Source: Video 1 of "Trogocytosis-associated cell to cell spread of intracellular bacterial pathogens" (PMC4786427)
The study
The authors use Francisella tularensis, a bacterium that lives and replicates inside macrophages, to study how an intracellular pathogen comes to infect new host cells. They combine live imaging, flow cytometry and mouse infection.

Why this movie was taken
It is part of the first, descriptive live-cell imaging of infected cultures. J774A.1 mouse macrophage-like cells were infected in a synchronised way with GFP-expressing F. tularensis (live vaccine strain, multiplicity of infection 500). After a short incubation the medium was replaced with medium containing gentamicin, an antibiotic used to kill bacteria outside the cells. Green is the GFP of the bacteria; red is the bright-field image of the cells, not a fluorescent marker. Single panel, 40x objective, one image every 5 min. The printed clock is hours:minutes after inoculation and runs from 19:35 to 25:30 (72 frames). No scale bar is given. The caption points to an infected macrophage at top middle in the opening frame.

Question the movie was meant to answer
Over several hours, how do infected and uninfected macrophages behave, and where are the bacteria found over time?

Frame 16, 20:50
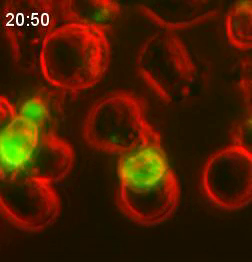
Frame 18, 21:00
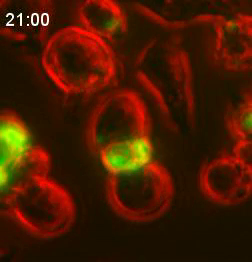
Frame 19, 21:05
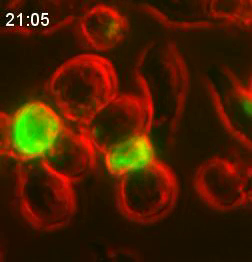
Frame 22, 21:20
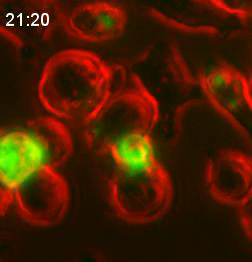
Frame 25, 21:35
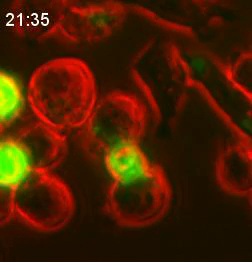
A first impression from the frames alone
Recipients gain GFP in steps and then plateau, while a nearby host brightens. Seen and measured in the notes: the central cell's signal rises about sixfold between 20:50 and 22:40, mostly by 22:00 beside the donor, then is flat. The lower host is level after 24:15. The upper-right cell's GFP at least doubles between 21:15 and 25:30. Inference: transferred bacteria may lag, be contained, or be killed as fast as they grow. A load set by repeated transfer and not by replication would be an unusual way for infection to build up.

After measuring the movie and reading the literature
Two newly infected macrophages show little bacterial growth
Two of two macrophages that received glowing bacteria from a touching infected neighbour gained most of their glow during contact and then changed little for one to three hours, but a third infected cell nearby was just as flat and only one brightened quickly, so slow growth is not shown to result from the transfer.

Biology first: when a macrophage takes Francisella from a living neighbour, does its load rise because the bacteria divide or because more are handed over? The decisive tests, counts in depth with viability, division and vacuole markers, cannot be run on this movie. What can be measured is green signal per cell with the donor masked.

Two of two recipients gain signal while touching the donor. The central cell rises 2.8 to 5 fold over roughly an hour, depending on the mask. That is faster than the brightest-growing patch in the field, so growth alone does not explain it. The reported 'steps' and 'sixfold' do not survive: with a wider mask the rise is a ramp, and the jump at 22:00 is partly bacteria being uncovered as the donor moves and the cell rounds up.

Afterwards the central cell has no net trend for three hours, with growth faster than about one doubling in 10-14 h excluded for the window as a whole. The last 75 minutes, however, show a weak rise in both recipients, equivalent to a doubling near 5 h. The lower cell is clearly visible only in that window. So near-level is shown well in one of two cells, and approximately in the other.

The comparator is weak. One infected patch doubles in about 2 h, but it was half of a brighter cell that stretched and split, so the gain since 21:15 is 2.3 fold and its last part is uncertain. Another infected cell, not touching the donor, is flat or falling for 4.6 h. With three of four infected cells near level, the plateau cannot be tied to transfer.

Video 2 shows the gain in two more recipients but is too short to test a plateau.

The source paper pictures these transfers (Fig. 1A), reports viability in recipients (Fig. 2A) and population counts (Fig. 2D), and plots no load per cell. The nearest work, by the same group, already reports several bites per recipient and an endosomal stage with ordinary escape timing; others found LVS in J774 largely cytosolic by 6 h and linked replication to escape. A quiet interval after arrival is therefore expected.

I judge the observation partly right and the cause open. Ordinary import plus early lag is the likeliest account (about 0.5), ahead of cell-to-cell differences (0.25), imaging limits (0.15) and balanced killing (0.1). What is new is only a trace in two living cells.

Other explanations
1) Differences between macrophages, or late-infection slowing, unrelated to transfer. FOR: 3 of 4 measured infected cells are near level, including one not touching the donor; population CFU stops rising after 24 h in Fig. 2D. AGAINST: one patch in the same field keeps brightening. About 0.25.
2) Containment, or killing balanced by growth. FOR: flat GFP allows it, and GFP cannot separate dead from non-dividing bacteria. AGAINST: viability by propidium iodide is alike in donors and recipients (Fig. 2A, 2 experiments, BMDM, Schu S4), and the stain does detect dead bacteria. Not tested in LVS/J774. About 0.1.
3) Imaging limits as main cause: bleaching, single plane, unknown display scaling, donor halo, bacteria redistributing in the stretched comparator. FOR: results change with mask and the comparator split. AGAINST: the patch brightens under the same exposure; no focus correlation. Bleaching could hide slow growth but hardly a 2 h doubling. About 0.15.
4) Gentamicin carried into recipients: untested here.

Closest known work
Nearest: PMC6499538 (opened), same group: recipients 'often take several bites of the same donor cell', gain several bacteria at once, and hold them in EEA-1 then LAMP-1 vacuoles before escape. Same: repeated import and a vacuolar phase. What is left as new: only a per-cell fluorescence trace of import then near-level signal, in two living cells.
PMC3562505 (opened): LVS in J774, replication after escape, about 3 log10 in 24 h (about 2 h per doubling by my arithmetic); uptake from medium.
PMC10987565 (opened): F. novicida J774 time-lapse, 'kiss and run'; no growth timing after transfer in passages read.
PMC12043706 (opened): states bacteria escape and replicate in recipients; no time course in passages read.
PMC7374111 (opened): LVS live imaging; says transfer is relatively rare and does not account for most spread.
PMC9600446 (search opening only): M. tuberculosis growth varies between macrophages.

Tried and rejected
Sixfold rise and discrete steps: rejected, because fold and jump shrink with a wider mask, although break-point fits on the 26-px mask favoured steps (BIC 632/627 vs 641 for a ramp). The 14 min doubling from a check is also mask-dependent and is dropped. 'Flat to the end': narrowed after the late slopes. Whole-region sum for the upper-right cell: rejected for donor halo. Lower-cell values while covered by the donor: treated as occlusion. Donor growth: not measurable (saturated, partly off frame). Plateau in Video 2: too short.

